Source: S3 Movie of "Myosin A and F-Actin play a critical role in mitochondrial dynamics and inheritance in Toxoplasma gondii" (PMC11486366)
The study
The authors ask whether the motor protein Myosin A and actin have a part in the shape, position and inheritance of the single mitochondrion of Toxoplasma gondii, an intracellular parasite grown here in human foreskin fibroblasts.

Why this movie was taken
It is the live view of the Myosin A knockout, to set beside parasites complemented with wild-type Myosin A (filmed separately). Parasites express HSP60-TdTomato, which labels the mitochondrion; this is presumably the magenta signal, over what looks like a grey transmitted-light image (the colours are not explained). Parasites invaded for about 30 min, then were imaged at 37°C with a 63X lens, 13 z-planes 0.15 µm apart. Single panel, no scale bar stated. Timing is unsure: the caption says a frame every 2 min, but the methods say every 10 min, and the printed clock (00:00:00 to 00:05:10 over 32 frames) fits 10 min per frame if read as days:hours:minutes, that is 5 h 10 min.

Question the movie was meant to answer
How does the labelled mitochondrion behave over time, in shape, position and movement, in a parasite without Myosin A?

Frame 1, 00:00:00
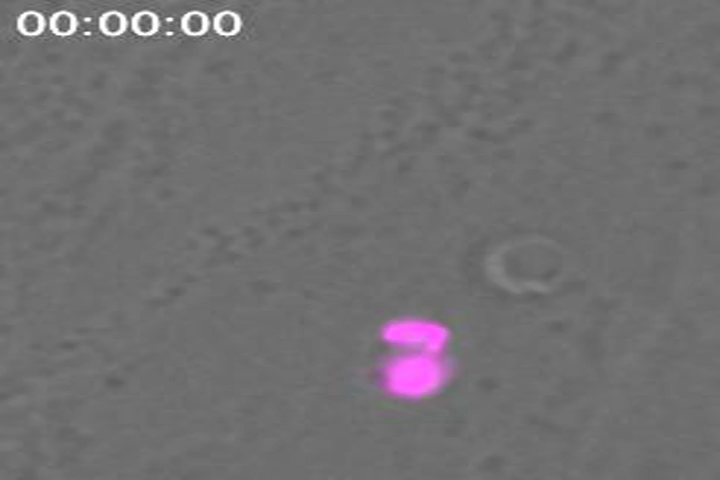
The system is a Toxoplasma parasite that has probably just entered a human fibroblast, and its single mitochondrion, whose matrix is lit by HSP60-TdTomato. In intracellular parasites this organelle usually forms a lasso around the cell periphery, tethered to the inner membrane complex beneath the plasma membrane. Earlier work shows that it retracts into "sperm-like" or collapsed forms in extracellular parasites and regains the lasso after re-entry. Myosin A works beside that same membrane complex, pulling on actin to power gliding, invasion and egress. The experiment asks whether losing this motor also alters how the mitochondrion is shaped, held in place and shared out to daughters.

Here the mitochondrial signal forms no clear open lasso. It is a dense rounded mass joined, or nearly joined, at one side to a bent, rod-like arm. This could be one organelle still partly retracted after the extracellular phase, with a compact body and an extension. It could also be a lasso seen at an angle, or the mitochondria of two neighbouring parasites, because the parasite outline is not resolved in transmitted light and the bright signal may hide a narrow lumen. One frame cannot assign this shape to Myosin A loss; whether the mass opens, moves or divides will be more telling.

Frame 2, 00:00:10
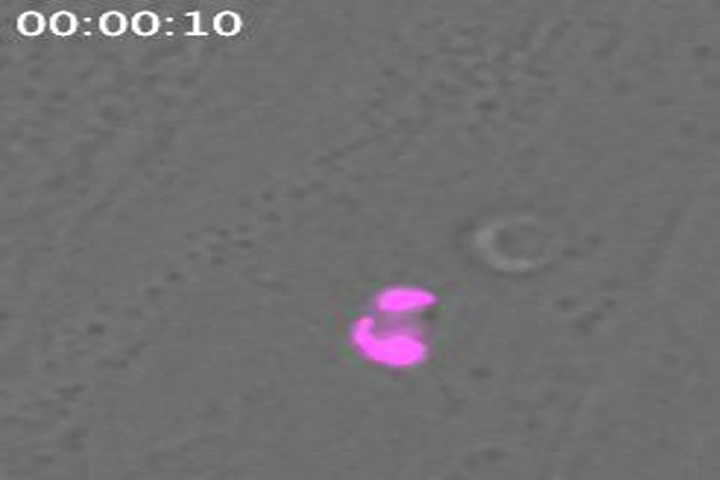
The mitochondrion is being rearranged: the dense mass has unrolled into a hook with a thick body and a thinner arm that curves toward the rod-shaped part. The bent link that seemed to join the two parts on the opposite side is no longer visible. Over about 10 min, if the clock is read that way, this fits a retracted organelle extending again along the cell periphery after invasion. If so, some reshaping can proceed without Myosin A, perhaps through membrane-complex tethers.

The parasite could instead have rolled or tilted, showing the same loop from another side. Weak HSP60-TdTomato signal between hook and rod may be mitochondrion outside the thin imaged stack, so the gap is not evidence of fission. Two neighbouring parasites, each with its own mitochondrion, also remain possible. Much of the displacement is shared with the nearby ring-shaped structure, so it is mostly field drift rather than parasite motility.

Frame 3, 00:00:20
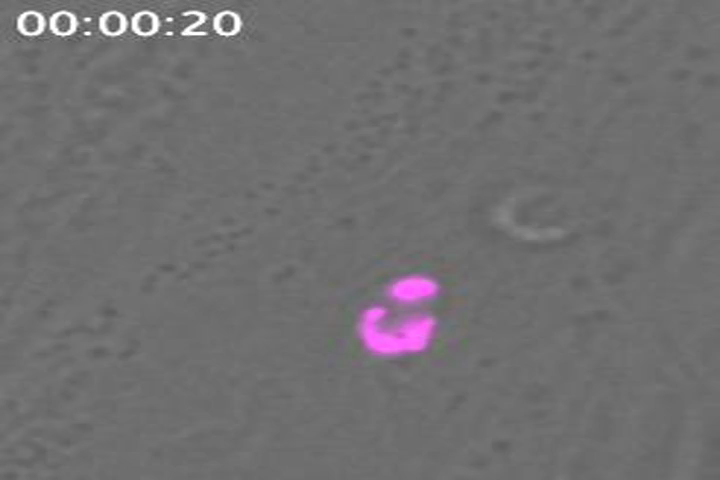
The mitochondrion keeps opening. The thick end of the hook has thinned and sent up a second, blunt arm, so the organelle now forms a U with both arms pointing toward the separate rod. This favours continued extension along the parasite periphery, so at least partial opening probably does not require Myosin A. The motor could still affect its speed or final shape.

The rod has shortened to a compact oval, and the faint HSP60-TdTomato haze between it and the U has weakened. Total signal is also falling, by roughly a sixth since the start, so fading or a small focus change explains part of the thinning and of the lost haze. If this is one lasso, its linking stretches may be thin or out of the imaged stack. The clearer separation makes a second parasite's mitochondrion somewhat more plausible, but does not show fission. A tilt of the parasite could account for part of both shape changes.

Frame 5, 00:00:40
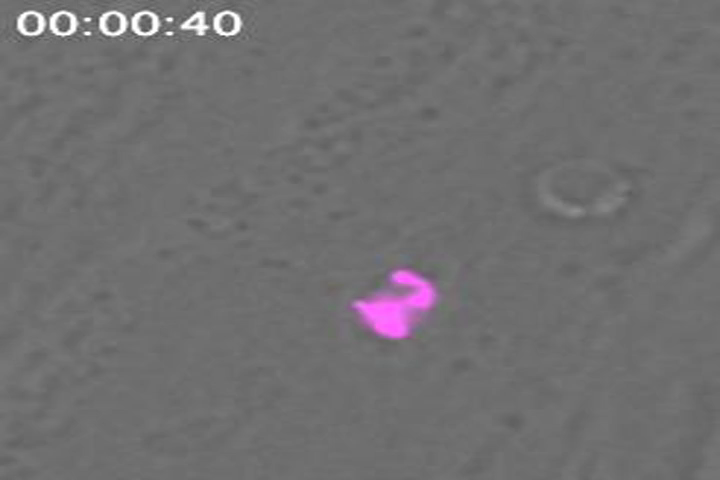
The mitochondrion now looks like one continuous organelle, folded into a wedge-shaped body with a hooked arm. First one arm of the U sent a faint, beaded extension toward the separate oval. Then, in the second half of the interval, the oval's place was taken by the curved end of a hook that runs unbroken into the mass on that same side. This weakens the two-parasite idea and suggests that the earlier gap was a thin or out-of-stack stretch, although contact or overlap in projection could look the same.

The U has closed into a dense wedge with a pointed corner, so my earlier reading of steady opening into a lasso was too simple. Either the organelle folds back and forth, or the parasite has rolled and shows the loop edge-on. The neighbouring ring does not help to choose: it has moved away from the mitochondrion by more than the host granules moved, so it is probably a loose object. If the reshaping is real, large changes within about 10 min do not need Myosin A. Other motors or whole-cell twisting could drive them.

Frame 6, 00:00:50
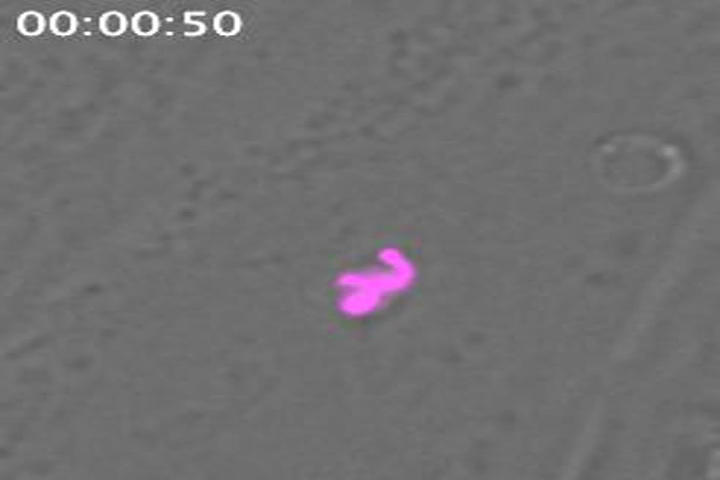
The mitochondrion keeps its hooked arm while its dense end loosens into a fork. The former wedge is now a short, narrow finger and a thick, rounded lobe with a notch between them, both joined to the stalk that leads into the hook. The wedge's pointed corner was therefore probably the tip of this finger, lying against or over the lobe. The hook's persistence supports one continuous organelle, and nothing has visibly separated.

The fork may be a partly collapsed lasso with folds spreading apart, or branching of the organelle. Toxoplasma mitochondria are known to branch as daughter scaffolds begin to form (PMC8406264), but no daughter buds are resolved here. If this is true reshaping, the limbs can move apart without Myosin A; a small roll of the parasite could also reveal the notch.

The neighbouring ring jumped away while the host granules barely shifted, so it is probably loose debris and says nothing about the parasite. The mitochondrion moved further than the granules, by a fraction of its own length, so the parasite or its vacuole probably shifted slightly within the host cell.

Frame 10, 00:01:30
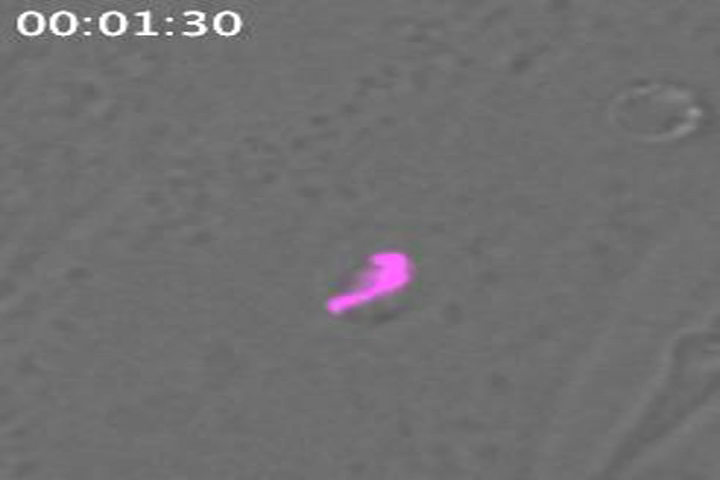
The mitochondrion has passed from a fork into a sperm-like form: a thick, bent head with one long, thin tail. The lobe first drew away from the stalk until it was a bulb on a faint neck. Then, within one frame, the hook folded into a compact mass with the bulb barely attached, and in the next a continuous straight tail ran from the mass to a blunt tip. The near-break was therefore probably a thin or out-of-stack bridge, not lasting fission. The short finger is gone, so the branching before inheritance I suggested earlier now looks less likely.

Sperm-like mitochondria are common in extracellular and invading parasites, and in earlier work they are also a normal intermediate as a collapsed organelle re-expands to a lasso after entry, on a schedule that varies between parasites (PMC5311943). This form could therefore be a step of ordinary post-invasion remodelling rather than a defect, although here it follows a more open U, so the path is not one-way. Without Myosin A, large shape changes continue, perhaps because contacts with the membrane complex form and release, or because the parasite twists. A dark, curved shadow beside the tail probably marks the parasite's or vacuole's edge; if it rolled, the tail could be a loop seen edge-on.

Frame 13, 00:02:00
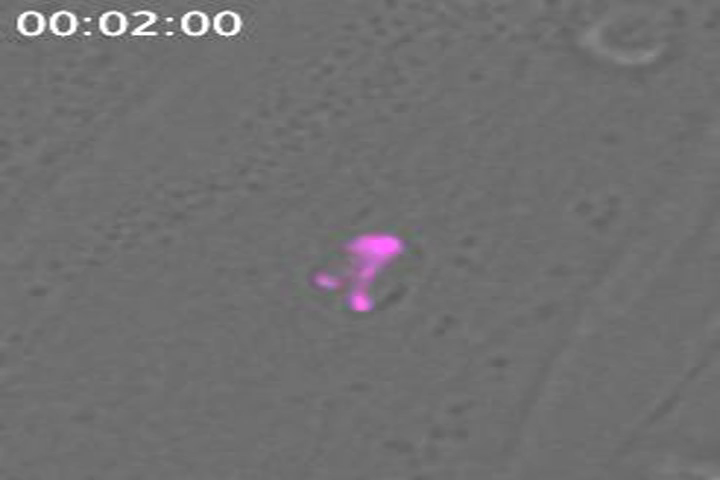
The mitochondrion keeps its sperm-like polarity, a bulky head and a thin tail, but the tail is unstable and the signal is now broken up. First the tail dimmed to a wisp against a wedge-shaped head. It then returned with a swollen tip on a rounded head. Finally the head flattened into a cap on an uneven stalk ending in a bulb, with a dim patch of HSP60-TdTomato to one side.

The patch lies roughly where the tail tip had been relative to the head, so it may be a second limb or the far side of a folded loop, joined through a thin or out-of-stack stretch. Faint signal toward the stalk favours this over true fission, though fragmentation is possible. The tail's return suggests its loss was partly a focus or tilt effect.

Thin limbs may still be repositioned without Myosin A, while the persistent head suggests incomplete spreading along the periphery. Whether the motor normally promotes that spreading needs the complemented parasites.

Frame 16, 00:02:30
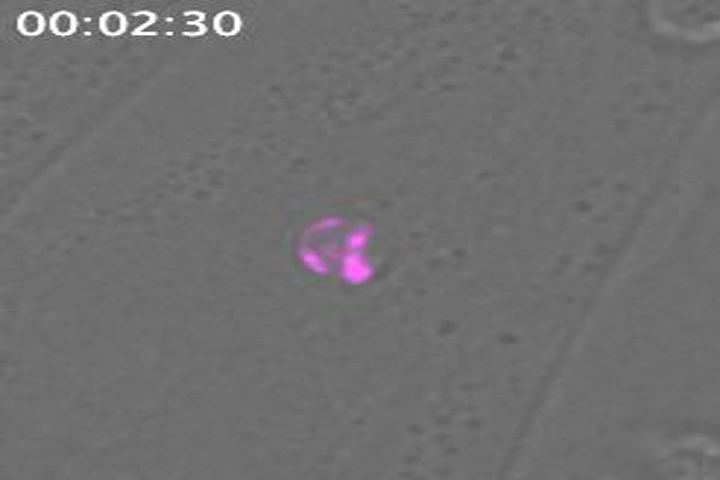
The mitochondrion has opened into a lasso-like loop, the closest yet to the form typical of intracellular parasites. The bulky cap first thinned into an arch reaching the side patch, while the stalk stayed attached. The arch then separated visibly from the stalk, and it now curves as a thin strand into the thickened patch, facing a shorter stalk with a heavy bulb. The patch was therefore probably a limb of the same organelle, not a fission fragment.

As the cap thinned the bulb brightened by about 40%, although HSP60-TdTomato as a whole did not increase, so matrix may have shifted along the tubule; a roll of the parasite would also redistribute the signal. The persistent head I described earlier was not persistent, and may partly have been a loop seen edge-on.

A faint curved edge, probably of the parasite or its vacuole, runs just beyond the bulb and round the side opposite the arch, and the arch bows outward as if completing the same rounded contour. The thin strand therefore probably lies along the periphery, and spreading there can occur without Myosin A, perhaps through membrane-complex contacts. Gaps remain at both ends of the stalk, so a closed lasso is not shown, nor is its stability.

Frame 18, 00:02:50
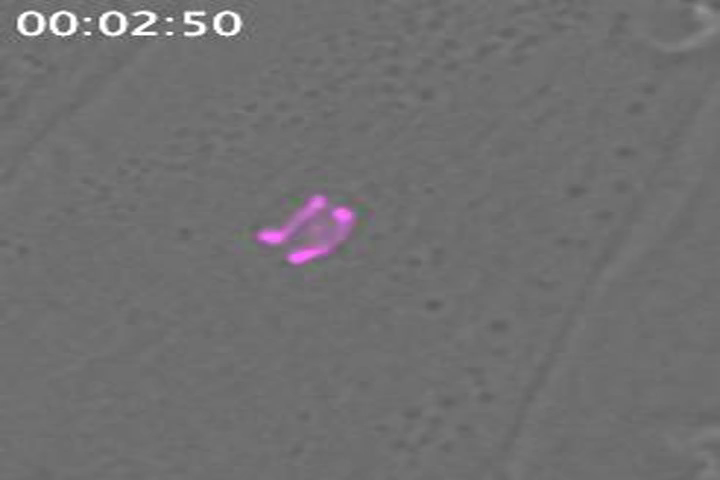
The mitochondrion has gone from an open loop to a folded form and back to an open one. The loop first closed into two strands that met or crossed, above a heavy bulb on a faint neck. The strands then parted into two roughly parallel limbs, one straight and one curved, each thickened at both ends. The single heavy bulb is gone and HSP60-TdTomato is shared more evenly, so matrix has probably spread along the tubule, although a change of tilt could look similar.

The four outer ends point in nearly the same directions in the folded and the reopened form. The ends may therefore be held at the periphery while the tubule between them is redrawn; a large roll between these two frames is less likely, since it should have moved the ends.

The limbs may be opposite sides of a lasso along the parasite periphery, with linking stretches too thin or out of the stack; faint signal between them fits this. Fission or two side-by-side organelles are not excluded, but earlier gaps closed again.

The last loop was therefore not a settled state, and the organelle can still open without Myosin A. It moved roughly twice as far as the host granules over the interval, so beside field drift the parasite or its vacuole probably shifted, or the organelle moved within it.

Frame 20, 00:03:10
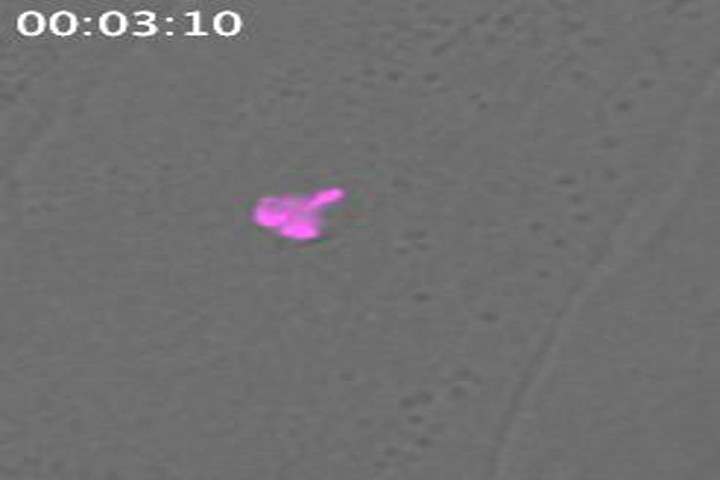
The mitochondrion has folded up again, from two open limbs into a compact three-lobed body with one straight arm. The limbs first shortened and thickened while keeping their places, and the curved one tightened into a C. Within the next frame they were replaced by a rounded lobe with a dim centre, a second lobe beside it and the arm, all joined by diffuse HSP60-TdTomato signal. This supports one organelle over fission products, though overlap in projection could also join them.

The thickening fits a tubule that shortens and packs its matrix into less length, perhaps as some peripheral contacts release while the arm stays extended. The dim centre may be a small loop or fold. Three projections could also be early branching before inheritance, but an earlier fork disappeared and no daughter buds are resolved.

Open forms therefore still do not last without Myosin A, whether from weak anchoring, other forces or a rolling parasite. Most of the displacement is again shared with host granules.

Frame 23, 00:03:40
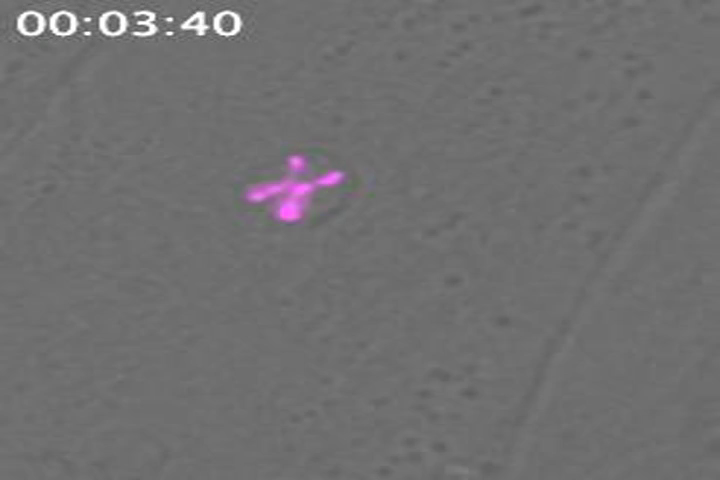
The mitochondrion has spread from the three-lobed body into four limbs around a common centre, a form that persists while its limbs change length. A fourth, short limb first appeared beside the straight arm, as the rounded lobe drew out into a bulb on a faint neck. The limbs then shortened and thickened, and now they have thinned again: two form a nearly continuous strand through the centre, with a heavy lobe on one side and a small, weakly joined knob on the other.

The four limbs point in about the same directions as the four ends of the two open limbs seen before the organelle last folded. They may therefore be the same ends re-extended to the same places, with the tubule between them now crossing at the centre, rather than four new branches. Branching as daughter scaffolds begin to form is known in Toxoplasma (PMC8406264), and some four hours after invasion a parasite could be approaching division, but no daughter buds are resolved. A lasso folded across itself could give the same cross.

The faint curved edge of the parasite or its vacuole is clear again, running outside the heavy lobe and one end of the long strand. The ends thus lie inside a common outline and near its rim, which suggests that Myosin A is not needed to extend limbs outward.

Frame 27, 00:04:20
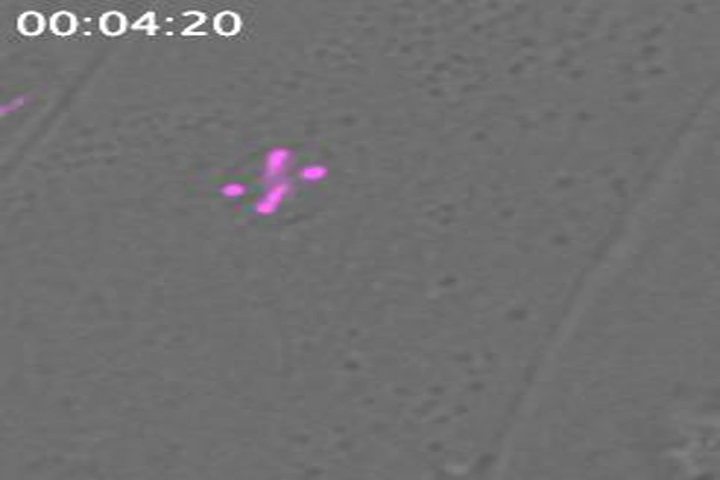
The mitochondrion keeps its four-limbed plan for about half an hour, then its continuity breaks within one frame. First the limbs drew together into an elongated bundle, with two strands side by side at one end, while the knob on its weak neck faded. Now HSP60-TdTomato marks two central rods, joined by faint signal, and two isolated ovals on opposite sides.

The ovals lie about where the tips of the long strand had been, so they are probably limb ends whose links have thinned or left the shallow stack. Earlier gaps closed again, and in Toxoplasma the mitochondrion normally divides only late in daughter formation, so fragmentation is possible but unproven. Four pieces could also be two loops cut in cross-section, as in two daughters or adjacent parasites, but no buds or separate outlines are resolved.

The curved edge remains beyond the limbs, suggesting they share one parasite or vacuole. Branching thus persists without Myosin A, but stable inheritance is not shown. A second labelled mitochondrion, presumably another parasite's, has entered the field beyond a host-cell edge.

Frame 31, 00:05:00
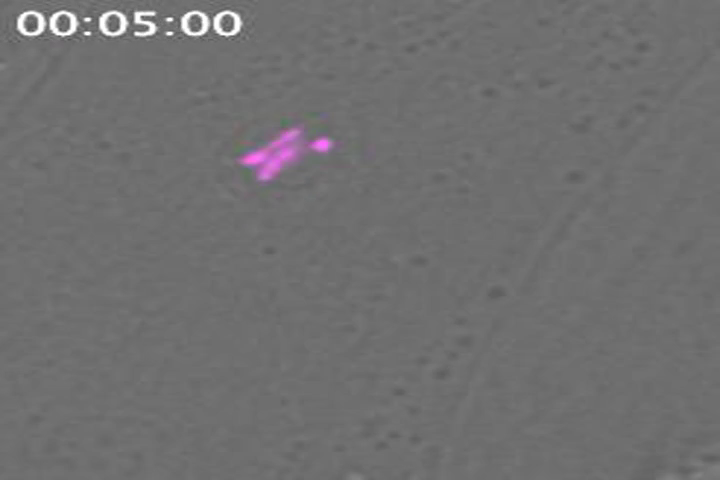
The mitochondrion reconnects its apparent fragments and then folds into a narrow bundle, so lasting fragmentation now looks unlikely. First a thin HSP60-TdTomato strand joined one isolated oval back to the centre, while the opposite oval stayed apart. Ten minutes later, on the longer clock reading, that oval too ran into a branched body with all its limbs joined. The limbs then drew alongside each other, and now form two nearly parallel strands with diffuse signal between them. The lobe on one side has become a separate knob, probably a limb end whose link is thin or out of the stack, as with earlier gaps that closed.

The paired strands could be the two sides of a flattened lasso, or branches aligning before inheritance. No buds or separate parasite outlines are resolved, so neither division nor two daughters' mitochondria is shown. Without Myosin A the limbs still regroup within tens of minutes, through other forces or a roll of the parasite, but no stable lasso has formed.

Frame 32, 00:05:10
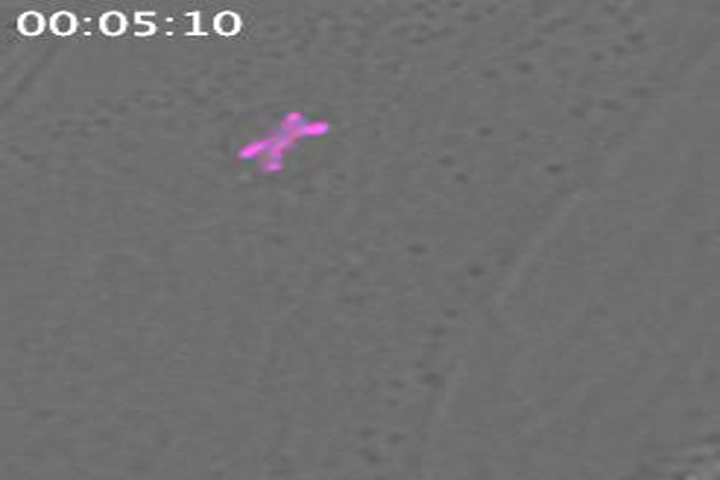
The mitochondrion reopens from two parallel strands into a four-limbed cross, and the separate knob is joined again. HSP60-TdTomato now runs through a thin central bridge into two long limbs with bright, blunt ends and two shorter limbs with small, swollen tips. The knob's place is taken by the end of one long limb, which supports it having been a limb end with a thin or out-of-stack link rather than a fission product.

The four-limbed plan, first complete at 00:03:20 and last clear half an hour ago on the longer clock reading, is back with its ends pointing in nearly the same directions. These four ends have kept their bearings, mostly within about 10 to 20 degrees, since the open loop refolded at 00:02:40, while the tubule between them has been redrawn many times. They may be sites held at the periphery. A lasso pinched or crossed at its middle fits this, and so does a branched organelle approaching inheritance, but no daughter buds are resolved.

Over the whole movie this Myosin A knockout mitochondrion extends, folds and regroups without visibly settling into a closed lasso or dividing. The motor is therefore not essential for large shape changes. Parasite rolling could explain much of the early change, but less of the later change, in which the ends stay put. Whether the motor steadies the organelle needs the complemented parasites.

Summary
Toxoplasma's single mitochondrion usually lines an intracellular parasite as a lasso, tethered to the membrane complex where Myosin A also acts. In this knockout, HSP60-TdTomato shows an organelle that keeps changing shape. Times are clock labels, probably hours and minutes.

It began as a dense mass beside a bent rod (00:00:00), opened into a U (00:00:20), then refolded into a wedge with a hook (00:00:40). A fork and a sperm-like head and tail followed (00:00:50 to 00:01:30). A gapped, lasso-like loop appeared at 00:02:30, closed, and reopened as two limbs at 00:02:50. These folded into a compact three-lobed body by 00:03:10. From 00:03:20 a four-limbed form dominated. It broke into apparent pieces (00:04:20), rejoined, narrowed to parallel strands (00:05:00) and reopened as a cross (00:05:10).

From 00:02:40 the four outer ends kept nearly the same bearings while the tubule between them was redrawn. Held ends with a mobile middle could explain this; a parasite rolling within its vacuole could explain more of the earlier changes. No daughter buds or lasting fission were resolved.

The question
The movie answers this partly. In this parasite without Myosin A, the mitochondrion folds, opens and extends limbs within single intervals, and never visibly settles into a closed lasso. The frames at 00:00:40, 00:02:30, 00:02:50, 00:03:40 and 00:05:10 show this best. Large apparent shape changes therefore continue without the motor. The early sperm-like form is not by itself a defect, because it is a known step in regaining the lasso after invasion (PMC5311943). Signal also fell by about 60% in the first two hours, so some apparent thinning is fading or focus.

Position is only partly answered. Part of the displacement is shared with host granules, but from 00:02:30 to 00:02:50 the organelle moved about twice as far as they did. A faint curved edge beside it lets the limbs be placed inside one outline, but not along a resolved parasite axis. Inheritance is not shown. The complemented movies show vacuoles of many parasites at different frame intervals, so they are not a matched control, and instability cannot be assigned to Myosin A loss from this single parasite.

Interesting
The four ends of the open limbs at 00:02:50, of the cross at 00:03:40 and of the cross at 00:05:10 point in similar directions, mostly within 10 to 20 degrees, although different ends appear joined each time. They may be peripheral contact sites that hold without Myosin A; in other work such contacts last at least 10 to 30 minutes (PMC5311943). Branching before inheritance, or a lasso pinched at its middle, would also give four ends. Confidence is moderate for the stable ends, low for the cause. A membrane-complex label such as IMC10 and a daughter-bud marker such as IMC3, followed through division, would separate these.

Limbs often end in swellings joined by faint necks, and apparent breaks close again, as after 00:04:20. Matrix may collect in bulbs along a continuous, constricted tubule. I am fairly sure that most breaks are not lasting, which agrees with the absence of spontaneous fission or fusion in apicomplexans (PMC8406264), but less sure of the cause, because the stack spans only about 1.8 µm. An outer-membrane marker, deeper stacks and matrix photobleaching would test continuity.

The loop opened and collapsed rather than being kept, perhaps because the stretches between the held ends are weakly tethered. Confidence is low. Faster volumetric imaging of matched single-parasite vacuoles, in knockout and complemented parasites, would distinguish tether loss from rotation.

